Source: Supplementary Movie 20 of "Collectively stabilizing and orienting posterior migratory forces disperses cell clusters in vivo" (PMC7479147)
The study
The authors use two-photon imaging of living Drosophila embryos to study how primordial germ cells (PGCs), which start as a tight cluster enclosed by the endoderm, behave during the stage when they normally leave it. They compare wild-type PGCs with PGCs lacking Tre1, a G protein coupled receptor.

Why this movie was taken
It belongs to experiments on chimeric clusters, made by transplanting PGCs of one genotype into a host embryo. Here a small number of wild-type PGCs were transplanted so that they sit as individuals among host PGCs. The host is most likely tre1 mutant; this is inferred from the text, as the movie's own legend was not available. Transplanted PGCs carry lifeact-tdTomato (F-actin, magenta); host PGCs carry Moesin actin-binding domain-GFP (F-actin, green). Single panel, probably a maximum intensity projection. The printed clock runs from 0 to 40 min over 21 frames, about 2 min apart. No scale bar is visible.

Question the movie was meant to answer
How do individual transplanted PGCs move relative to the host cluster over time, and does this differ between cells at different positions?

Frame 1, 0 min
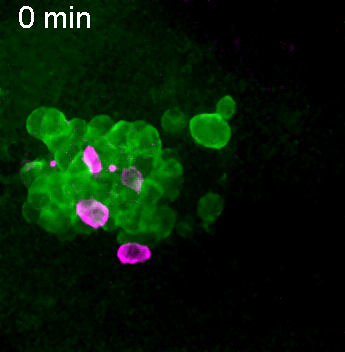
These are primordial germ cells (PGCs), gathered as a cluster inside the gut primordium; the endoderm enclosing them is unlabelled. In wild-type embryos, PGCs are known to polarise, loosen their E-cadherin contacts with one another, separate and crawl out between endoderm cells. Tre1, a G protein coupled receptor, is needed for this: in other work it helps move Rho1 and adhesion proteins to the cell's rear, and PGCs without it mostly stay clumped. The chimera asks whether a cell with its own Tre1 can leave when its neighbours probably cannot, and whether being buried or at the edge matters.

At the start the host PGCs are mostly still packed together, with Moesin-GFP marking rounded actin cortices pressed against each other; a few host cells already lie apart. Four lifeact-labelled donor PGCs are sitting singly. One is at the outer margin, flattened along the cluster with a strong actin cortex and at most one side touching host cells. A second lies near that same margin, and two overlap the interior, although in a projection they could be above or below it. The two tiny round lifeact bodies are probably cell fragments. A single time point cannot show who is moving.

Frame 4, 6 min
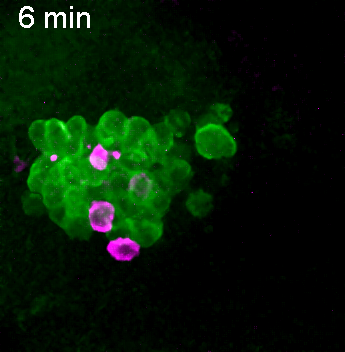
The donor PGCs are active, but none has left the cluster yet; only the outer one is clearly changing position relative to its neighbours. It slides along the margin toward the second donor by roughly half a cell length, while the other three drift slightly the opposite way, probably carried with the surrounding host cells. It rounds up, then flattens again, keeping a strong actin cortex, so it is remodelling its cortex while staying beside the host cells rather than crawling outward.

The second donor turns its long axis outward before becoming more compact, and now sits at a notch with its outer face exposed. One interior donor briefly extends a tapered tip, then mostly shortens it without net advance, as if neighbour contacts were holding it. A lifeact-positive body I called a probable fragment now seems joined to this cell, so it could be a protrusion, or merely overlap in projection.

Host cells jostle and shift their packing, yet stay clumped: they are motile but not dispersing.

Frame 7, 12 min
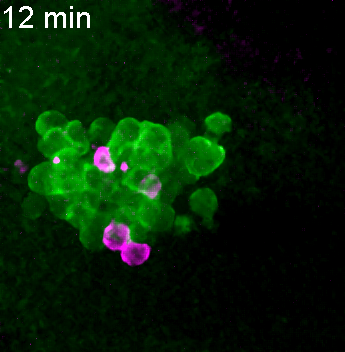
The second donor PGC is now pushing outward, the clearest sign so far that a donor at the edge can move independently of its neighbours. It shifts by over half a cell length toward the outside, farther than the slight drift of the nearby cells. Early in the move it draws a thin tail from its inner side while lifeact is strongest at its outer end, then it rounds up with only a short point left behind. That looks like a rear still adhering to neighbours and then being pulled in, as expected if Tre1 is working, though adhesion itself is unlabelled.

It now abuts the outer donor, which has rounded up and still lies against host cells along its inner side. Its earlier slide toward the second donor has stopped: it drifts back the other way, at least partly carried with the margin, so the two meet mainly because the second donor comes out.

The interior donors keep changing shape without net escape. The lifeact body I thought might be joined to one stays separate, so a fragment is likelier. The large detached host cell moves back toward the cluster: motile, but not dispersing.

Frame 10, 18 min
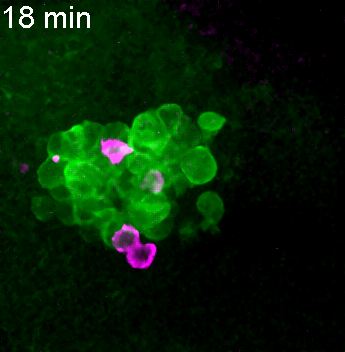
The outward push of the second donor PGC has paused: the edge pair now stays at the margin, and their small sideways shift roughly matches the drift of nearby host cells. The second donor keeps a ragged, lifeact-rich inner face against the hosts, so it is probably still adherent there. A lifeact-positive speck appears briefly among the hosts just behind it, then disappears; this may be a remnant of its trailing tail, but no link to the cell is visible. A gap opens between the outer donor and the hosts, leaving at most a small corner of contact, so by 18 min it touches mainly the other donor.

The more active interior donor grows angular, with a thin process and then tapered corners reaching between hosts. It also shifts by about a third of a cell length toward the margin nearest it, against the local host drift, so it can move between neighbours although it does not get out. The neighbouring lifeact body touches it, separates, then seems to merge, so its identity remains open. The other interior donor barely moves.

The large host cell rejoins the cluster's edge, which fits hosts that move but do not disperse.

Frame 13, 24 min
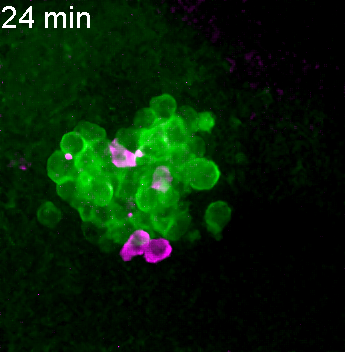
The second donor PGC has become active again at the outer edge. It first smooths the ragged face I took as adhesive and rounds up, then in the last couple of minutes pushes out a blunt, lifeact-filled lobe pointing away from the hosts. This is probably a new leading protrusion, although its cell body has mostly just drifted with the cluster, so it is not yet an escape.

The outer donor swings around it and regains some contact with the host margin, and the two now lie side by side. It is therefore mobile but not heading outward, so being exposed is not enough to fix direction.

A lifeact speck is again visible among the hosts behind the pair, unconnected to either cell. It could be a tail remnant or unrelated debris; in another chimera from this study, similar specks lie among the hosts throughout, so its presence alone says little about the second donor's rear. The active interior donor stays angular and held among its neighbours; the adjoining lifeact body now hangs on a narrow neck, as either a bleb or an abutting fragment.

Hosts keep rearranging: one peripheral cell separates slightly while another draws inward, without general dispersal.

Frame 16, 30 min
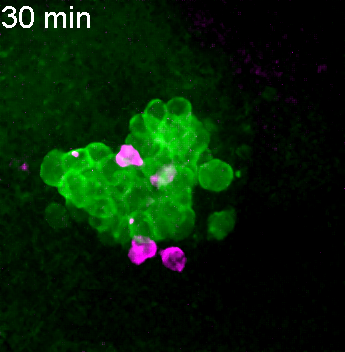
The outer donor PGC has now broken contact with the second donor, so both its neighbours and the cluster are behind it. It first builds lifeact-rich bulges on its outer side, then moves outward by roughly 0.4 of a cell length relative to the drifting hosts, leaving a gap and only a small point facing its former neighbour. This fits a cell leading with actin while its rear lets go, and revises my reading that it was not heading outward.

The second donor keeps its outward lobe for several minutes on a narrow waist. By 30 min the lobe and body have become one compact cell, with the body shifted toward where the lobe had been, mostly along the margin, so it probably flowed into the lobe. Its inner face still overlaps the hosts, perhaps held there by adhesion.

The active interior donor absorbs its attached lifeact body, favouring a bleb or protrusion over a fragment. It then raises a broad, lifeact-rich lobe toward a notch opening between host groups, withdraws it, and tapers the other way, into the cluster. With its outer face now exposed in the notch, it is less buried than I assumed, yet it does not leave.

One large host cell edges away, but most hosts remain clumped.

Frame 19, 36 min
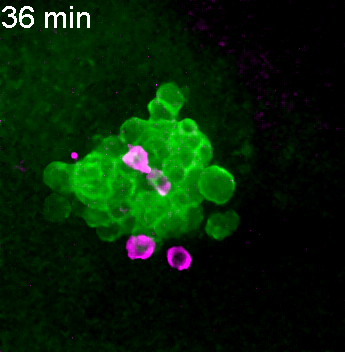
The outer donor PGC is free of the cluster but has paused, while the second donor remains attached at the margin. The outer donor rounds up with a fairly even lifeact cortex and no clear leading front, and it only drifts along with the hosts. The gap between the two donors still widens, because the second donor does not follow that drift and slips back along the margin by about a quarter of a cell length.

The second donor retracts its outward bulges and becomes round, but its inner part still overlaps hosts. From about 34 min a rounded host PGC bulges out of the margin at the same place and by 36 min shows beyond the donor's flank. Hosts at the edge can therefore push out too, and the donor has not clearly released. The lifeact speck stays among the hosts, bright until 34 min and dim at 36, which could be a change of depth.

The host groups draw together and close the notch, enclosing the active interior donor again. It keeps a tapered tip pointed deeper into the cluster. The other interior donor first rounds up, then elongates toward it until they appear to touch, so both are active without escaping.

Two host cells push outward in tandem but stay attached to each other and to the cluster, probably because their contacts fail to release.

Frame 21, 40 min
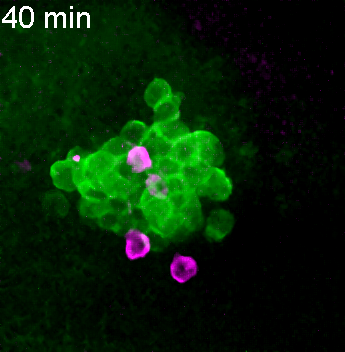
The outer donor PGC resumes migration, now clear of the cluster. It moves steadily outward by nearly half a cell length: lifeact first concentrates at its outer end, then the cell rounds up with a small point facing back toward the cluster. That fits an actin-rich front followed by rear retraction, and suggests its earlier rounding was a pause. About half a cell width now separates it from the nearest host.

The second donor stays at the margin and narrows toward the hosts, keeping its strongest lifeact around the outer body, with the bulging host cell still pressed against its flank. The speck behind it brightens again, then stretches into a thin streak roughly in line with this taper. It could be part of a tail still anchored among the hosts, but no continuous link is visible and unrelated debris remains possible.

The interior donors remain enclosed. The active one retracts its tip and rounds up, separating from its companion. The host pair swings about but stays attached, so over 40 min only edge donors gain lasting ground, one of them clearly free. With four donors in projection, this supports position mattering but does not prove it.

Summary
PGCs leave their cluster by polarising, pushing an actin-rich front outward and releasing the rear from neighbours; in other work Tre1 lets PGCs polarise and detach before crossing the gut wall [PMC13273321]. Here four lifeact-labelled donors sit singly among presumed tre1 mutant hosts. The outer donor slides along the margin (0-6 min), and the second pushes outward trailing a tail (6-12 min). The pair then pauses at the edge, while the outer donor loses most of its host contact (by 18 min). By 24 min the second donor extends an outward lobe while the outer donor swings alongside it and touches hosts again. Between 24 and 30 min the outer donor breaks contact with its neighbour and the cluster, pauses and rounds up by 36 min, and moves farther outward by 40 min. The second donor ends up protruding from the margin, tapered toward the hosts, with a host cell bulging out beside it from about 34 min. The interior donors keep changing shape but do not leave. Hosts jostle, opening a notch by 30 min and closing it by 36, and a few detach or rejoin, yet most stay clumped. The cluster as a whole drifts sideways, so only movement relative to neighbours counts.

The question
Movement does differ with position. After allowing for cluster drift, the second donor goes from overlapping the hosts to protruding at their edge, a net gain of about one cell diameter, but stays in contact. The outer donor, already marginal, shifts by only half to two thirds of a cell diameter overall but ends clearly free, about half a cell diameter from the nearest host. The interior donors make no escape; they mainly move closer to each other. One of them had its outer face exposed in the notch at about 28-34 min and still stayed, so exposure alone is not enough. The 0, 12, 30 and 40 min frames show this best. The movie answers partly: four donors in a projection are few, depth is hidden, and host genotype is inferred. It is consistent with buried cells being held by neighbours, but cannot show adhesion, Tre1 dependence or passage through the unlabelled endoderm.

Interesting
A lifeact speck sits among hosts behind the second donor (clearest at 24-34 min) and a thin streak lies there at 40 min. It may be a torn-off rear tether still stuck to hosts, but confidence is low: no continuity is seen, and another chimera in this study (Supplementary Movie 21) has about ten such specks among its hosts throughout. A membrane marker with E-cadherin imaging in single slices would test it.

The large detached host cell rejoins the cluster around 18 min, edges away by 30 and abuts it again by about 36. Mutant cells may be able to loosen but be recaptured by adhesion; confidence is low, because contact could be overlap in depth. Tracking such cells in 3D with host E-cadherin reduced would help.

The edge donors lie side by side at 24 min and separate as the outer one builds actin on its far side. Contact between them may redirect polarity, or the timing may be chance; confidence is low. Comparing departure directions of paired and solitary edge donors, or ablating one partner, would distinguish these.

